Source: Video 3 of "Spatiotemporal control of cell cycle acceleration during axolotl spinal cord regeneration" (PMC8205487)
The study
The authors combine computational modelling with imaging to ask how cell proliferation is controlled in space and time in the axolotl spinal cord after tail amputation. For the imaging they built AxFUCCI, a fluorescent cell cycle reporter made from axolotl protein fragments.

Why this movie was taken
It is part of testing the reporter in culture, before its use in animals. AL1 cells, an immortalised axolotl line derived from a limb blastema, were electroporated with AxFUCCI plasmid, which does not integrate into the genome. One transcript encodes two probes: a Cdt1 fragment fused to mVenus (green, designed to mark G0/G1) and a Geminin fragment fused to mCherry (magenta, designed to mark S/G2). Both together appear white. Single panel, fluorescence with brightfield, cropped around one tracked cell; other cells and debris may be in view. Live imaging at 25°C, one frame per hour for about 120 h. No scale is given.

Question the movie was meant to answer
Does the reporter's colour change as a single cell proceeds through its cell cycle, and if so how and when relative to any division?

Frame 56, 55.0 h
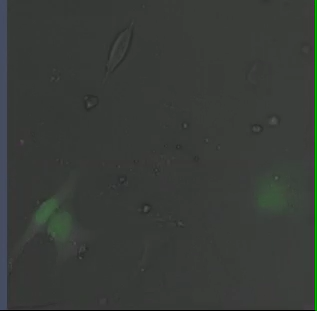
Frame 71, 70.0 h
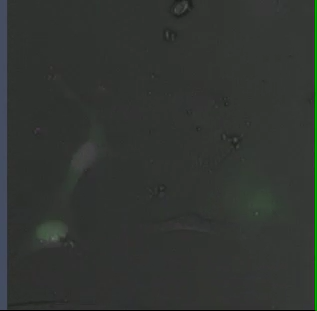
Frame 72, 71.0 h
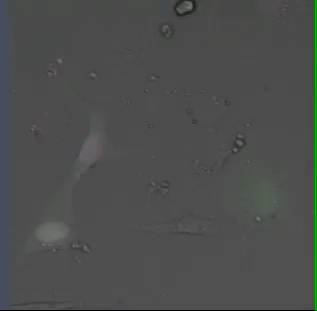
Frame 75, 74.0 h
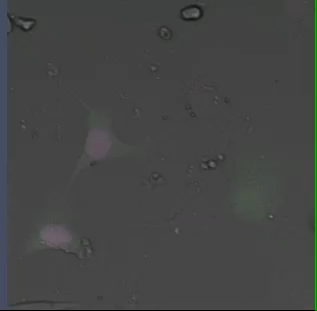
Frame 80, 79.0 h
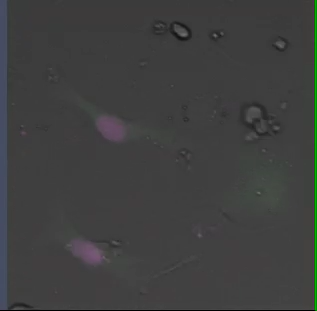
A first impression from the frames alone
The sisters appear to cross G1/S by different routes: Cdt1 falls first in one, Geminin rises first in the other. Seen: the first daughter passes through a dim neutral state at about 68-69 h, because her nuclear mVenus drops while mCherry stays weak. Her sister passes through a bright neutral state at about 70-72 h, because mCherry rises while mVenus is still strong. Known: Cdt1 destruction depends on replication- or Cdk-linked ligases, and Geminin accumulation depends on APC/C-Cdh1 shutting off. Inference: these two switches may not run in a fixed order even in sisters, so the neutral state may not mark the same moment in every cell. Flattening of the first daughter as she crawls off, overlying debris on her sister, and the background jump at 71 h could each mimic part of this.

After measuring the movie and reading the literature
One sister cell pair loses G1 marker unevenly
In one pair of sister axolotl cells the magenta S/G2 marker starts rising at nearly the same time, but one sister's green G1 marker fades about 3 to 5 hours earlier; this is not the reversed order first proposed, and dimming of one cell as she spreads could still explain it.

First, what could not be settled. There is one sister pair, no S-phase or thickness marker, and a compressed overlay. A model in which the upper daughter runs 2-3 h ahead and temporarily dims by a third to a half as she spreads can reproduce the main numbers, and a neighbour's green fell 44% without a colour switch, so dimming of that size happens.

The reporter's halves read different destruction machines: the Cdt1 fragment has a PIP box, the Geminin fragment a D box. By established knowledge the first is destroyed as replication starts and the second survives once APC/C-Cdh1 is off. The first reader proposed that sisters cross G1/S in opposite orders.

The visible part holds in 1 of 1 pair. The upper daughter turns neutral while dim (about 18 units, frame 70), her sister while bright (about 32, frame 73), against noise of about one unit. The opposite order does not hold: once leak is removed the upper daughter's mCherry matches her sister's through frame 70, and five of six hinge fits place mCherry onset before her green fall, one the reverse by 1 h.

What differs is green. Its half-fall is 2.7-4.9 h earlier in the upper daughter, while mCherry half-rise differs by -0.9 to +0.4 h and mCherry onset by 0-2.3 h. A plain delay with constant brightness is unlikely (0-3.4% of simulated runs). But core fits accept a common 2.5 h shift with gain 0.66 almost as well, and integrated fits with free channel gains do about as well as separate shifts. I therefore hold a variable Geminin-to-Cdt1 interval at about 45% and stagger plus dimming at about 43%.

The paper shows this movie in Fig. 3B but follows only the lower daughter after 67 h. Its single-cell traces already differ in order: green first in Cell 33, magenta first in Cell 30, together in Cell 41, with no comment in the passages I read. AL1 DNA content puts most double-positive cells near 2n, and in vivo they lack EdU, which fits Geminin rising before replication but cannot time Cdt1 loss. Video 2 offers no sister pair.

Elsewhere a lag between probes is reported to vary with cell line. What is left as new is a possible difference inside one sister pair: a small case of a known kind. Raw channels, a PCNA marker and a constant nuclear marker in many sister pairs would decide it.

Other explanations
1. Stagger plus dimming: the upper daughter runs the same sequence about 2-3 h earlier while her signal drops by a third to a half as she spreads or leaves focus.
For: she crawls off at just this time; common-shift core fit; colour-fraction lag 0.9-3.0 h; ramp simulations reproduce the result; the green neighbour lost 44% of its regional integrated green (260 to 145, frames 61-69) without a colour switch, so dimming this large does occur.
Against: constant-gain stagger is rejected; integrated signal should be less sensitive to spreading, yet shows the same lags; lower sister's integrated green is steady over frames 67-71, so dimming is not field-wide.
About 43%.

2. True opposite order (first reader's reading): Cdt1 first in one sister.
For: upper core red 16, 15, 14 while green falls 27 to 19 (frames 67-69); one of six hinge settings puts her green fall 1 h before mCherry onset (64.0 against 65.0).
Against: the other five settings put mCherry onset first; her integrated red rises 82 to 98 over frames 67-69; her mCherry equals her sister's.
About 8%.

3. Pure artefact of overlay, overlap or debris.
For: touching nuclei, debris, grey jump.
Against: in frames 68-71 the sisters differ by 16-22 green units in the same images, against noise near 1, before the jump.
About 4%.

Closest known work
Nearest outside the source: PMC11564245 (PIP-FUCCI, passages opened): Cdt1-mVenus loss taken as S onset; 'different cell lines sometimes showed a lag' of Geminin-fragment accumulation. Same: the two probes need not switch together. Differs: between cell lines, Geminin late, no sisters. Left as new: a different interval within one sister pair, with Geminin leading in the lower sister.

PMC8205487 (source, opened): same probes; differing order among unrelated cells is plotted, no sister comparison.

PMC7576148 (passages opened): Rb and APC/C-CDH1 inactivation order reverses under CDK4/6 inhibition. Differs: Cdt1 loss not the measured step.

PMC13705591 (passages opened): one chick reporter version keeps its Cdt1 probe past G1/S. Differs: reporter design.

PMC12580303 (passages opened): overview; standard G1/S overlap.

PMC4256085 (passages opened): stochastic G1/S timing in zebrafish; keyword search found no sister comparison.

PMC4802413 (passages opened): modelled variability of G1/S timing; not these probes.

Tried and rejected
- Threshold segmentation: merged cytoplasm or sister; replaced by fixed discs and 20 px integrated aperture.
- Single leak value: neighbour R/G ranged 0.05-0.46; lags recomputed on a grid.
- Common versus separate shift fits: undecided.
- Simulated plain-stagger null: constant gain rejected, dimming ramp not rejected; probability lowered.
- Hinge onset fits: mCherry onset differs by 0-2.3 h, so 'together' was narrowed.
- Neighbour as brightness control: its green varies with shape or focus and may not be constant.
- Video 2 as sister test: not testable.
- Sisters separately at frames 59-65: nuclei touch; only the pair was measured.

